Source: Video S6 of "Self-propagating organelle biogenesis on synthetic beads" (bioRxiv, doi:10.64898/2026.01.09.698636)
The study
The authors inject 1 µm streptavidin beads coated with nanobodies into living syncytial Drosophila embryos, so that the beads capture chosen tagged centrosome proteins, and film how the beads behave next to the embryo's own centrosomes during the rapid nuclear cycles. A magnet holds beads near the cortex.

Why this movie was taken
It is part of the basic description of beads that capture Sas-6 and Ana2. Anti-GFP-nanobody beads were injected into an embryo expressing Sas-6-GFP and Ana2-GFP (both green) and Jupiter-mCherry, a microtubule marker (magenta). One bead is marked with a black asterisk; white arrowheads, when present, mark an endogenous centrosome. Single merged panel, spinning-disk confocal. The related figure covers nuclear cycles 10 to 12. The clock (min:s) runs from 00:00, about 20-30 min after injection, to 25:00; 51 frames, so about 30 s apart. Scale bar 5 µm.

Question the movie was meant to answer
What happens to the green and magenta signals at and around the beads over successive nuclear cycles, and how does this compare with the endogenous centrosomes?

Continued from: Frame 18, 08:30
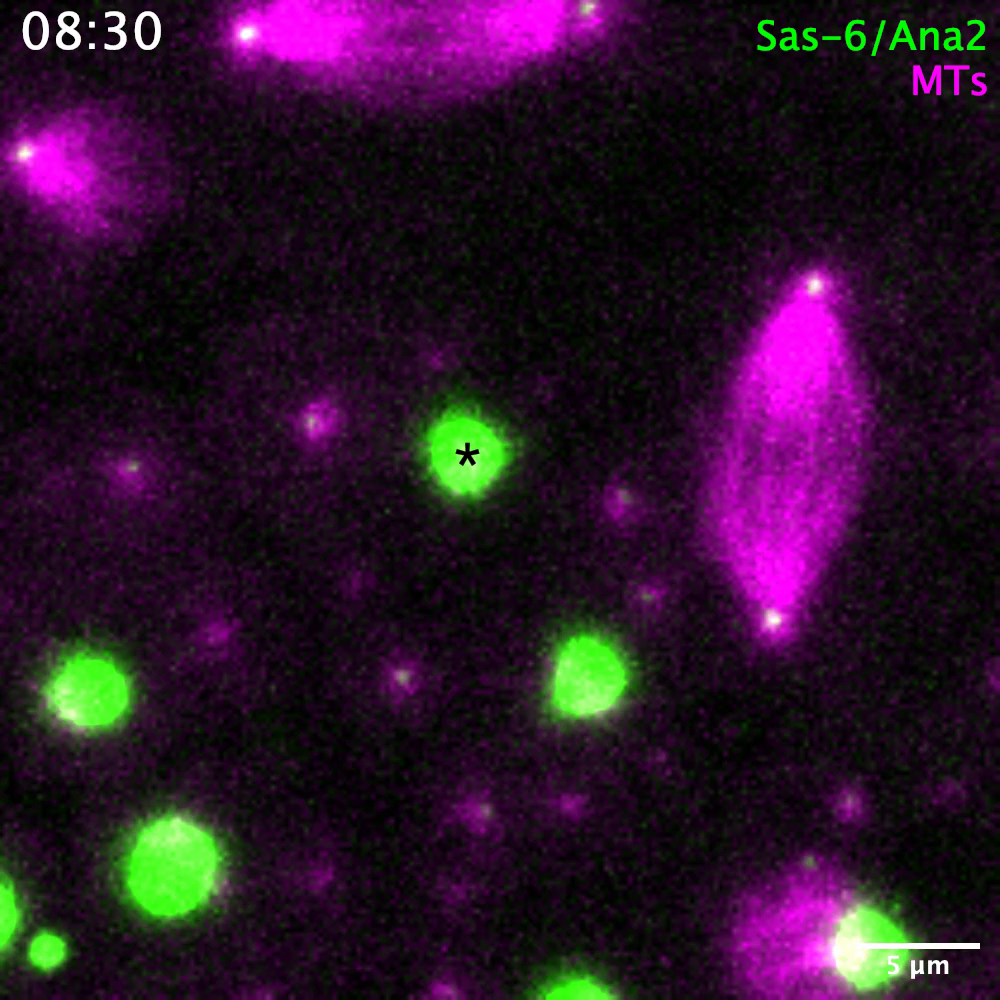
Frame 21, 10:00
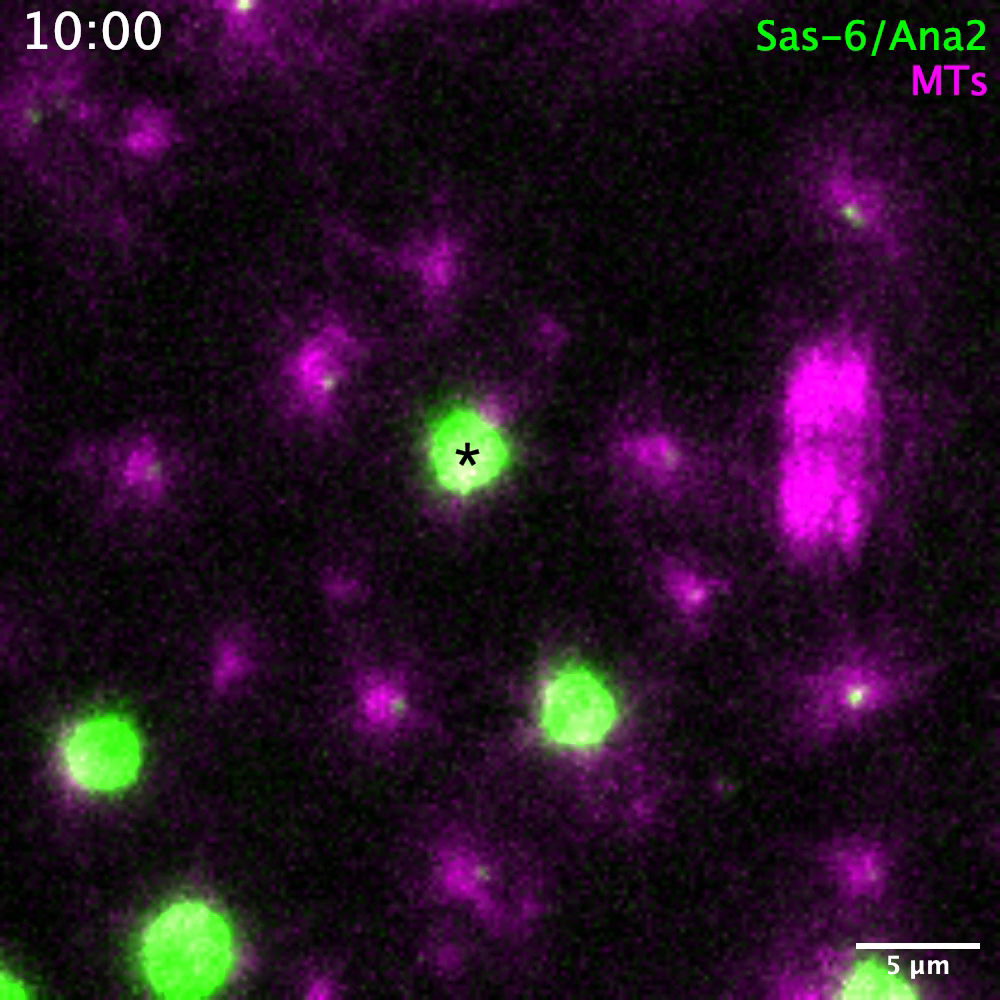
The embryo passes through anaphase into telophase. The nearby spindle's poles move from about 13.6 to 14.3 µm apart by 09:00, 16.0 by 09:30 and 19.6 by 10:00, an accelerating anaphase B probably driven by midzone sliding and pulling on astral microtubules. By 10:00, Jupiter marks a compact midzone with a darker central band, probably the antiparallel overlap. The gaps between it and the poles probably hold the daughter nuclei. Each centrosome now carries a loose aster.

The detached foci revive with this exit. From 09:00, and most clearly by 10:00, their Jupiter brightens and spreads, often lopsided around a Sas-6/Ana2 point. Jupiter patches also return at several bead surfaces, including the marked one, as in the previous exit. The foci's mitotic dimming was therefore reversible and follows the cell cycle; falling Cdk1 activity is the likeliest cause of the recovery, with tubulin released from spindles as an alternative.

The lowest bead's cloud fades as the spindles disassemble, favouring spindle-associated microtubules.

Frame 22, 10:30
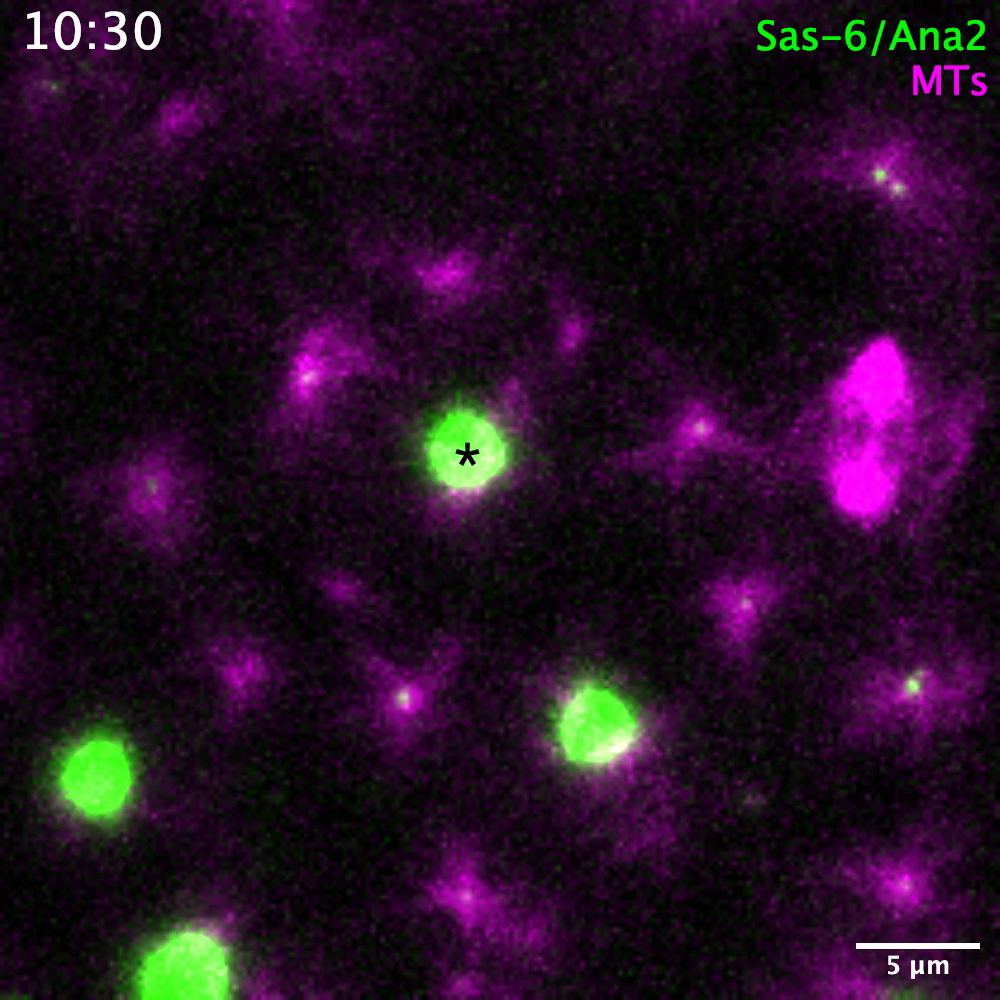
The embryo moves deeper into telophase, and its endogenous centrosomes begin to disengage again. The spindle poles lengthen only from about 19.5 to 20.3 µm apart, so anaphase B is ending. The midzone narrows into two dense, tapered Jupiter halves around a dimmer middle, probably as antiparallel bundles compact. At the upper pole, Sas-6/Ana2 now resolves into two points about 0.9 µm apart, much like the pair seen in the previous cycle; the lower pole shows a hint of the same.

The detached foci increasingly organise asters, with Jupiter-labelled arms radiating from several single, central Sas-6/Ana2 points. None clearly resolves into a pair, so duplication is not shown. Their off-centre points at 10:00 mostly leaned the same way, so that lopsidedness was probably partly movement between channel exposures.

Foci nearest the spindle shift away from the marked bead along with it, suggesting shared cytoplasmic flow. Jupiter strengthens on one side of the lower-right bead, consistent with renewed surface nucleation, but no new release is evident.

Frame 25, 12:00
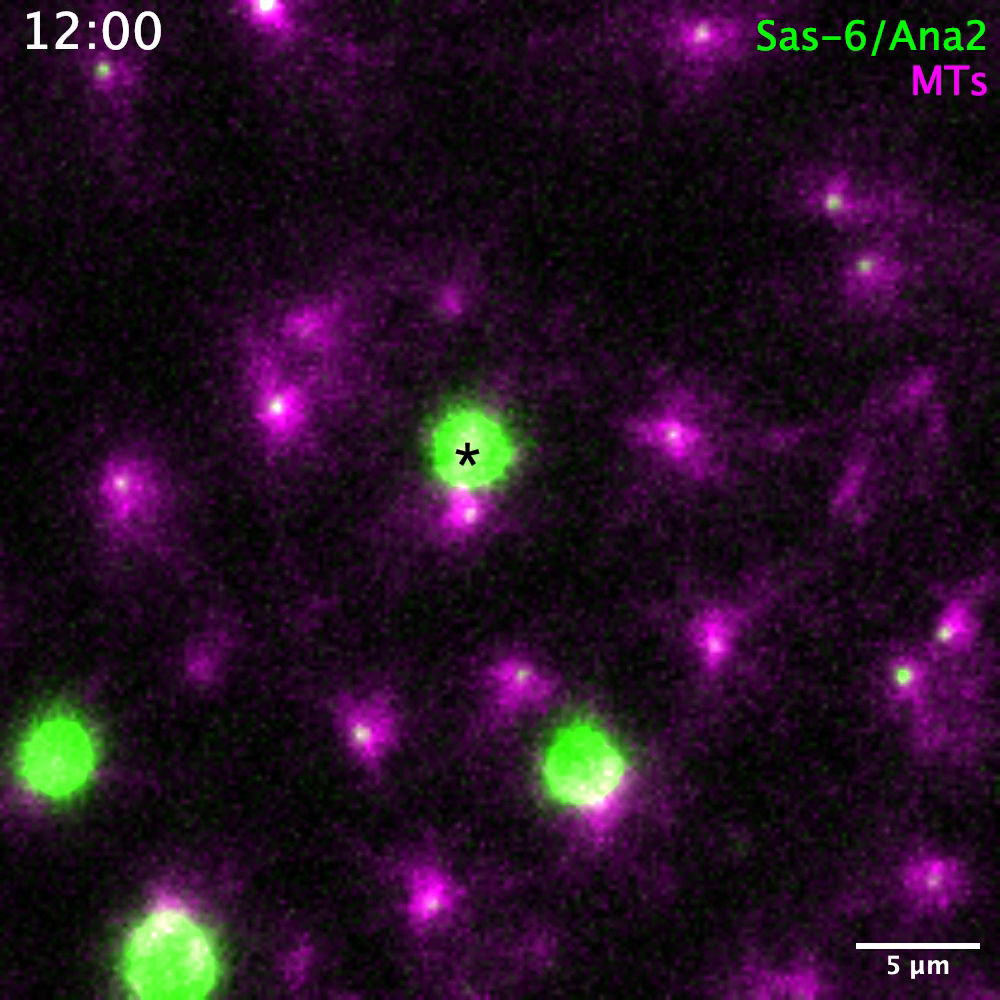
The embryo enters its next interphase, and the beads begin a second round of releasing centrosome-like foci as the endogenous centrosomes split. From the upper-left edge of the lower-right bead, a Jupiter focus emerges by 11:30 and reaches about 4.4 µm from the bead's centre by 12:00, carrying a Sas-6/Ana2 point. Beneath the marked bead, a surface patch condenses into a focus with a similar core, still touching. The beads are therefore not exhausted, and a shared mitotic-exit signal probably permits both release and centriole disengagement.

At both former spindle poles, the Sas-6/Ana2 pairs separate from about 0.9 µm at 11:00 or earlier to 2.4-2.9 µm. The midzone splays and dissolves to faint strands, completing spindle disassembly.

Most older foci tighten around single cores. The one left of the marked bead develops a second Jupiter patch about 3.5 µm away, but without a clear Sas-6/Ana2 point there, duplication remains unproven.

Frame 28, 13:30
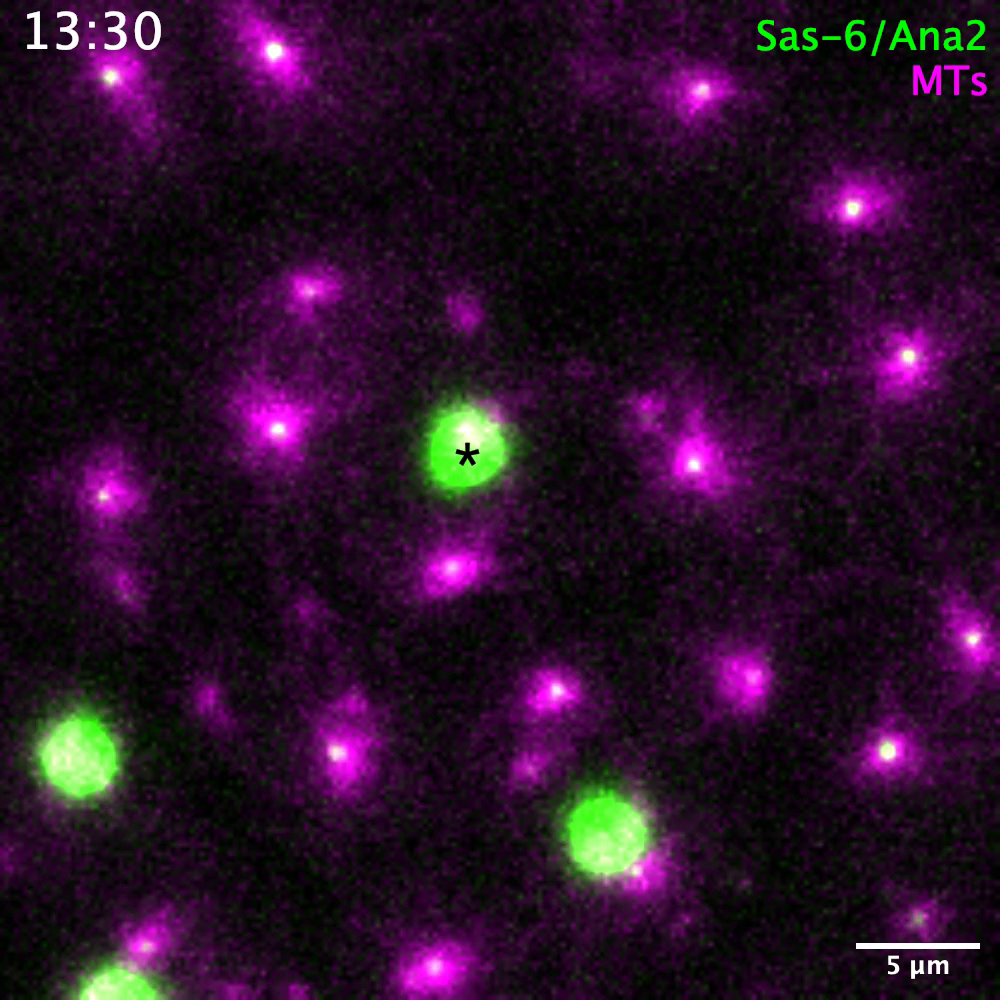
The bead-derived foci now appear to split, in step with the endogenous centrosomes. Both endogenous pairs separate, from about 2.9 to 6.4 µm and 2.5 to 5.6 µm. The focus left of the marked bead and its companion Jupiter patch part from about 3.6 to 5.8 µm, and that patch now tightens around a faint Sas-6/Ana2 point. At least three other foci, including the ones right of the marked bead and above the lower-right bead, gain weaker second patches 3-4 µm away. This makes centriole disengagement and duplication much more likely than at 12:00, although most second patches lack a clear core, so shed pericentriolar material remains possible.

Release also continues: the focus beneath the marked bead moves from about 2.6 to 4.9 µm from its centre, carrying a core, and new cored foci form at the lower-right and lower-left beads. Brighter Sas-6/Ana2 in several foci and endogenous centrosomes would fit S-phase cartwheel growth, though overlapping Jupiter or focus could contribute.

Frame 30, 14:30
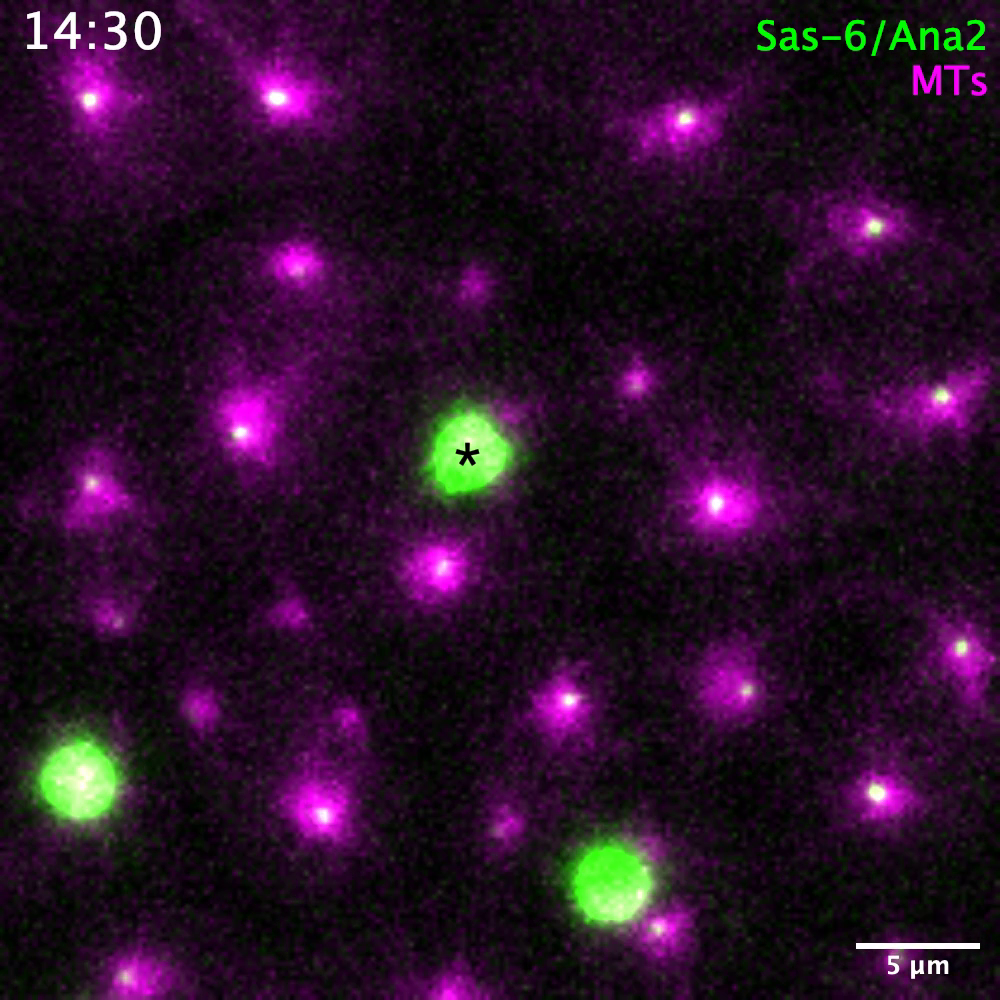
The bead-derived foci keep splitting, and more of the separating pieces look like centrosomes. To the right of the marked bead, a focus and its partner part from about 3.0 to 5.9 µm. The pair above the lower-right bead goes from 3.4 to 5.7 µm, and the one at the far left from 3.8 to 5.4 µm. All three dimmer partners tighten and show faint Sas-6/Ana2 cores, so disengagement of duplicated centrioles is now more likely than shed pericentriolar material. Unequal Jupiter and Sas-6/Ana2 within these pairs probably reflects a less mature daughter, or a smaller cartwheel.

Endogenous pairs, more evenly matched, slow as they separate (6.4 to 7.3 µm and 5.6 to 6.8 µm). Faint Jupiter arcs border the dark, probably nuclear, space beside them, fitting migration around a nucleus. Foci without an obvious nucleus also separate, so aster or motor forces probably suffice.

Release slows: the focus beneath the marked bead stalls near 4.8 µm, and the one at the lower-right bead edges from about 2.0 to 2.6 µm.

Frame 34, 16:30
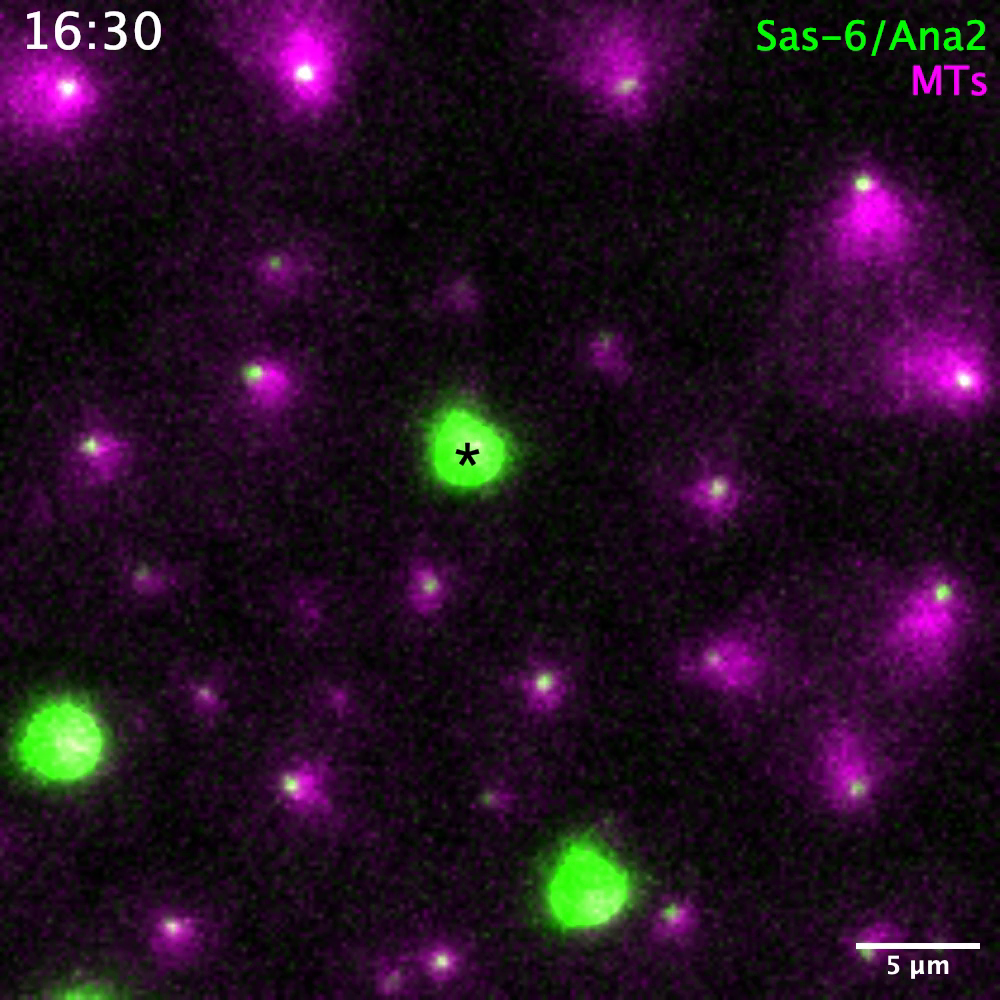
The embryo enters its next mitosis, and one bead-derived focus now appears to join a spindle. A faint Jupiter haze fills two nuclear regions by 16:00, probably as the envelopes become permeable. By 16:30 dense microtubule cones point inward from both endogenous pairs, whose centrosomes have spread from 7.4 to 8.9 µm and 6.8 to 8.6 µm.

As in the last mitosis, most detached foci lose Jupiter. The clearest exception lies at the edge of the lower of these nuclei, between it and the lower-right bead: it dims until 16:00, then its Jupiter rises on the nuclear side while its Sas-6/Ana2 core stays outermost. This is probably a third pole. The focus can be followed back through every interval to the upper edge of the lower-right bead, where it left at about 05:00 as one of two neighbouring foci; the other is now the focus right of the marked bead. The recovery beside a nucleus favours help from chromatin, probably through Ran-dependent microtubule assembly, over a lasting defect in the foci.

Several dim partner foci still hold Sas-6/Ana2 points, strengthening the case for centriole splitting. Most of those pairs have stopped separating, though the one right of the marked bead widens from 5.7 to 7.6 µm.

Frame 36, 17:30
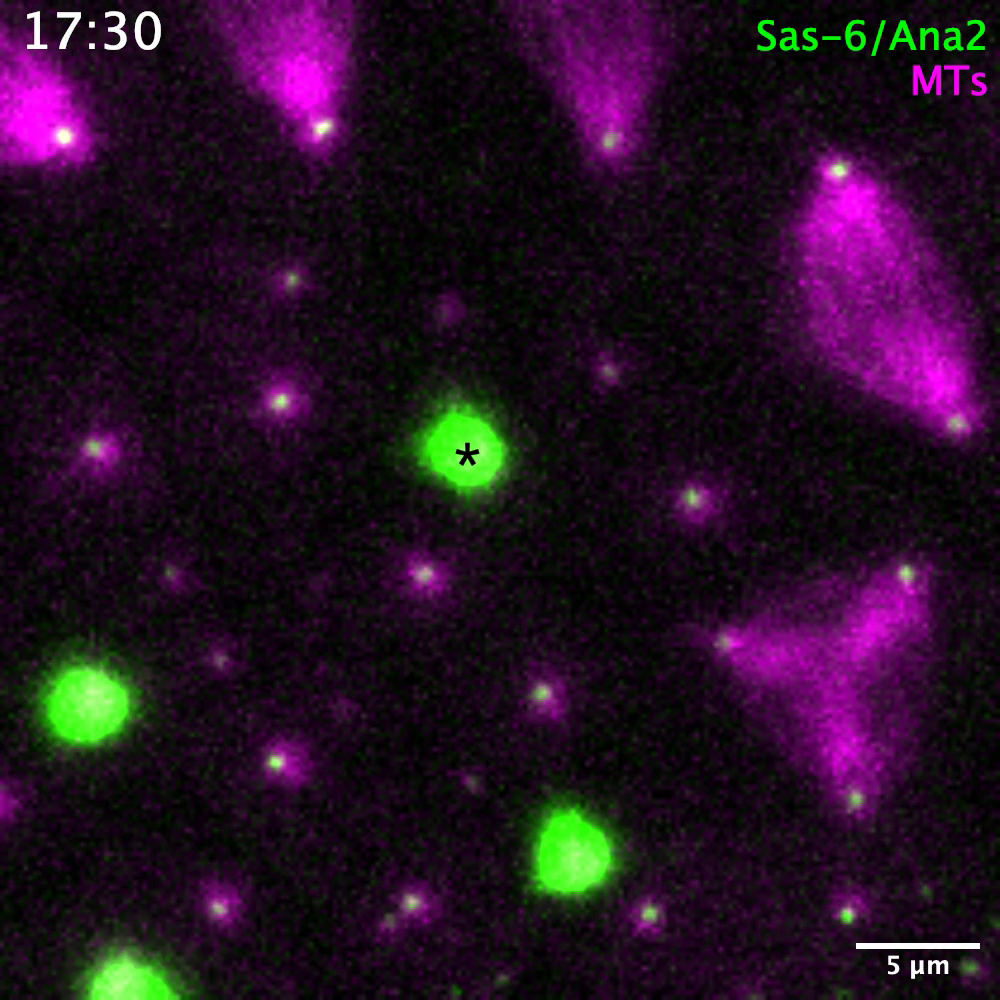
The embryo builds its spindles toward metaphase, and the focus released by the lower-right bead becomes the third pole of a spindle. Between the two lower endogenous centrosomes, three Jupiter-labelled arms meet by 17:00 and sharpen into a Y by 17:30, each tipped by a Sas-6/Ana2 point. This settles the uncertainty at 16:30: a bead-derived body can organise spindle microtubules that interact with those from endogenous poles. It also draws nearer to the upper of these (about 9.6 to 7.8 µm), while the endogenous poles part from 8.6 to 9.3 µm, probably as motors and crosslinkers balance three linked arrays. The dimmer sectors between arms may hold chromosomes, which are unlabelled. The neighbouring spindle stays bipolar, lengthening from 8.9 to 11.1 µm.

Foci away from nuclei keep Sas-6/Ana2 cores but only compact Jupiter. The endogenous poles change in a similar way on the side facing away from the spindle, where Jupiter has also fallen by roughly half since 14:30. The dimming is therefore probably a shared response to high Cdk1 activity, as in normal embryos [PMC10898259], and what the isolated foci lack is the additional array that forms with chromatin. The beads themselves show almost no Jupiter and no new release.

